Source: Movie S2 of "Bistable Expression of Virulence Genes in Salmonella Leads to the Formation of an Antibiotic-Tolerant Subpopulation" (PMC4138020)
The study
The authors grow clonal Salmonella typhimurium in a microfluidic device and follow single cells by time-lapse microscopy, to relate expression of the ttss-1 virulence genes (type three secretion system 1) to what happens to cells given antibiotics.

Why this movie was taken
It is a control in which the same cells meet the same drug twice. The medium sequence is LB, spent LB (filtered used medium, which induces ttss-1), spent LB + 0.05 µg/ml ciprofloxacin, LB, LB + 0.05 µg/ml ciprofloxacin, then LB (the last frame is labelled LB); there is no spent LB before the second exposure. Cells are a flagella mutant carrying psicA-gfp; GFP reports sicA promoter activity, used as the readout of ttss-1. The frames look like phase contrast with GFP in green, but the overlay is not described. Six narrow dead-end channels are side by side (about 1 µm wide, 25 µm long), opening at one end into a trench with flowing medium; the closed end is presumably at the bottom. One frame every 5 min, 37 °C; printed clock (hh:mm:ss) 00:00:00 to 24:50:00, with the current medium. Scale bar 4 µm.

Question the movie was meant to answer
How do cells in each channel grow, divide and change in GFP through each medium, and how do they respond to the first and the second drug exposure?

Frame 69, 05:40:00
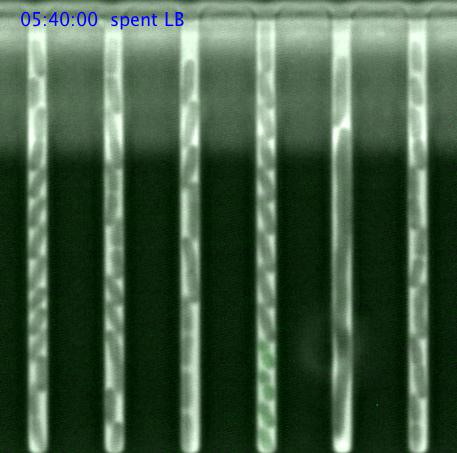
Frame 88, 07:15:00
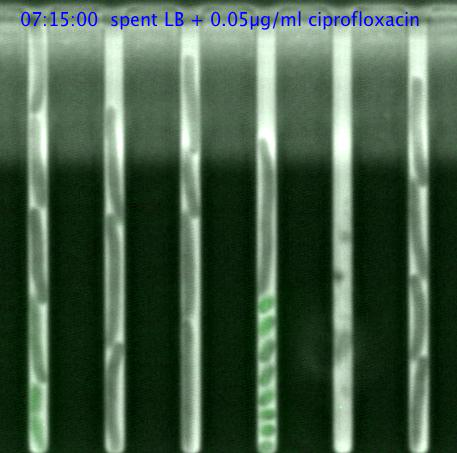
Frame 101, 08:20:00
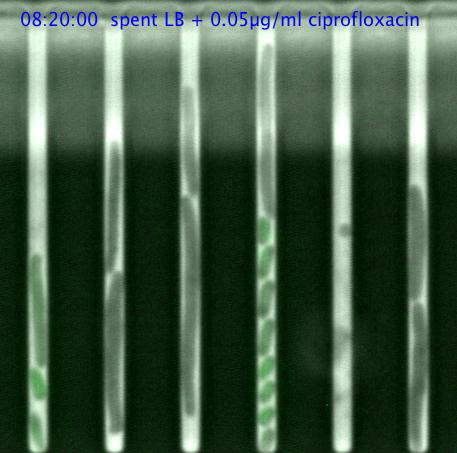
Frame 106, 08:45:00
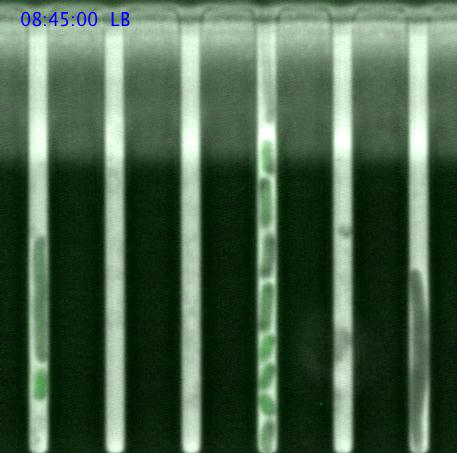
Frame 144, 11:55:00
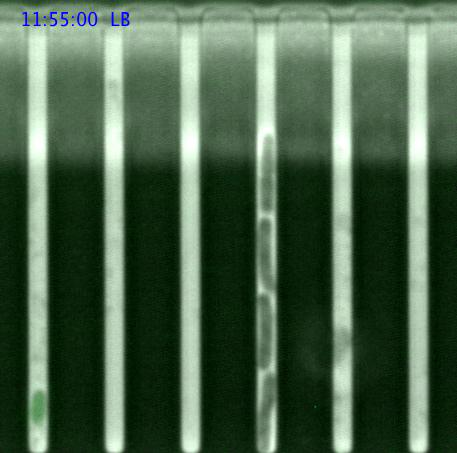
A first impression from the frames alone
Losses cluster in the first 25 minutes after the drug is replaced by LB. Seen: LB is labelled by 08:25. The second channel's filaments and the first channel's innermost sicA-positive cell are lost at 08:30-08:35, the third channel's filaments at 08:40-08:45, and the sixth channel's last filament by 08:50. These cells had mostly stayed intact through more than 2.5 hours of drug. Inference: the switch itself may trigger lysis of damaged cells, through an osmotic step, nutrient upshift or completion of a lysis programme once biosynthesis speeds up. Coincidence with the time needed for SOS lysis is the main alternative.

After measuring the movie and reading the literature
Drug-damaged bacteria vanish around washout, cause unresolved
Salmonella filaments vanish in four of six channels just after ciprofloxacin is washed out, but others had already vanished while the drug was flowing, here and in a sister movie, so these films cannot tell a burst set off by fresh medium from a delayed burst that was coming anyway.

The test that would decide this, channels kept in drug past the switch, is not in these movies. With exposures of 160 and 145 min they cannot separate a clock started by drug arrival from one started by the return to LB. So the cause stays open.

What is seen: Salmonella filaments grown in low-dose ciprofloxacin vanish in channels 2, 3 and 6, and the innermost green cell in channel 1, at frames 103-107, each within one 5-min frame, while neighbours carry on. The channel 1 cell leaves granules, which fits lysis.

The first reader's cluster leaves out earlier losses. Channel 5 empties at frame 88, channels 1, 2 and 6 lose filaments at 95-98, and another in channel 6 goes in the frame where the LB label appears. In Movie S1, same dose, 3 of 7 events precede the switch, 1 falls in its frame, 2 follow within 25 min and 1 comes later. Pooled, six events precede and six follow in equal windows.

Several measurements lean the other way. Per unit still at risk the rate is 2.55 times higher after the switch (p=0.09). If losses near the channel mouth, which may be ejections, are dropped, main becomes 1 before against 4 after (p=0.045, by hand), though S1 shows no rise (ratio 1.0). Medians align slightly better to the switch. Three channels darken at 100->101, one frame before the label, perhaps as medium arrives; steps of that size occur elsewhere. The risk set, limited to units that vanish, inflates the later rate.

Against a trigger: one measurable filament elongates at 0.54 doublings per hour late in drug and 0.57 after, without a jump. In the second exposure, one channel in LB throughout, a filament is lost 120 min after drug onset, before removal, and none at removal. S3-S5 show no wave at their switches, with other drugs, doses or strains.

I prefer, at about 60%, a delayed lysis wave that began under drug; a push from fresh LB stays possible at about a quarter. Mechanism is untested.

Figure S3, this experiment, and Figures 1 and S2 end each line at the last division, so lysis times are not plotted. Ciprofloxacin-induced prophage lysis in Salmonella is known (PMC10433948). What is left as new is only the timing of 17 losses in two movies.

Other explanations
1. Switch raises lysis by osmotic downshift or nutrient upshift, about 25%. For: rate ratios above; 5 of the 6 T1- filaments still in the channels of the main movie at frame 102 are gone by 107; the 4-6 level darkening of three channels and the lift of the ch2 basal end at 100->101 could mark medium arriving one frame before the label. Steps of similar size occur at other frames (ch2 98->99, ch3 97->98), and the lift may be pressure. Against: pre-switch losses in both movies; S1 ratio 1.0 without mouth losses; no jump of the ch6 junction (306, 301, 299). No osmolarity data were found.
2. Faster biosynthesis completes lysis. Against, from 1 filament only: ch6 elongates at 0.54 doublings/h late in drug (0.64 over frames 85-101) and 0.57 after, using different edges before and after. For: in S5, growth speeds up in LB and channels 1 and 2 (2 of 5 occupied) empty, ch2 leaving a small remnant, about 2.5 h later. In S1, T1+ cells expand from 88->89, so cells do sense the switch at once.
3. Ejection by flow or pressure at the medium change, about 10-15% as the main cause. Possible for mouth cells on either side of the switch and for neighbours lost together; unlikely for the ch1 basal cell, which leaves debris while its neighbours stay.
4. Spliced frames or drift: rejected, since ch4 and the ch1 outer cells continue smoothly.

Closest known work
Nearest, opened: PMC10433948. Ciprofloxacin induces Gifsy-1 in S. Typhimurium 14028s and its lysis genes increase killing, mostly in the first hour. Same: organism, drug, induced host lysis. Differs: plate counts, 1 µg/ml, another strain, no single-cell timing around removal in the passages read.
PMC12626290, opened: differences in Gifsy-1 antirepressor reporter between wild type and a tisAB mutant are largest in recovery in LB after ciprofloxacin. Differs: population assays.
PMC9348895, opened: on-chip transient dosing, but ampicillin and E. coli.
PMC9927147 (abstract only): E. coli single-cell killing kinetics under ciprofloxacin. PMC3869158 (abstract only): hypoosmotic lysis of single E. coli, no antibiotic.
Left as new: only single-cell loss times straddling removal, 17 events in two movies. Prophage involvement in this strain was not tested.

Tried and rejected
Counting only post-switch losses gives an apparent cluster; with pre-switch losses the pooled counts are 6 and 6. Dropping mouth losses restores a contrast in main (1 vs 4) but not in S1 (3 vs 1). The darkness drop in ch6 at 102 is the loss of its paler outer filament. The top of the main ch4 green block was too noisy, the ch3 junction track jumps between cells, and S1 ch4 green dims by dilution; none was used. S3 was judged from sampled frames only. Four of the five searches sought recovery-phase or osmotic lysis and one (27) prophage lysis in single cells; none returned a single-cell match.

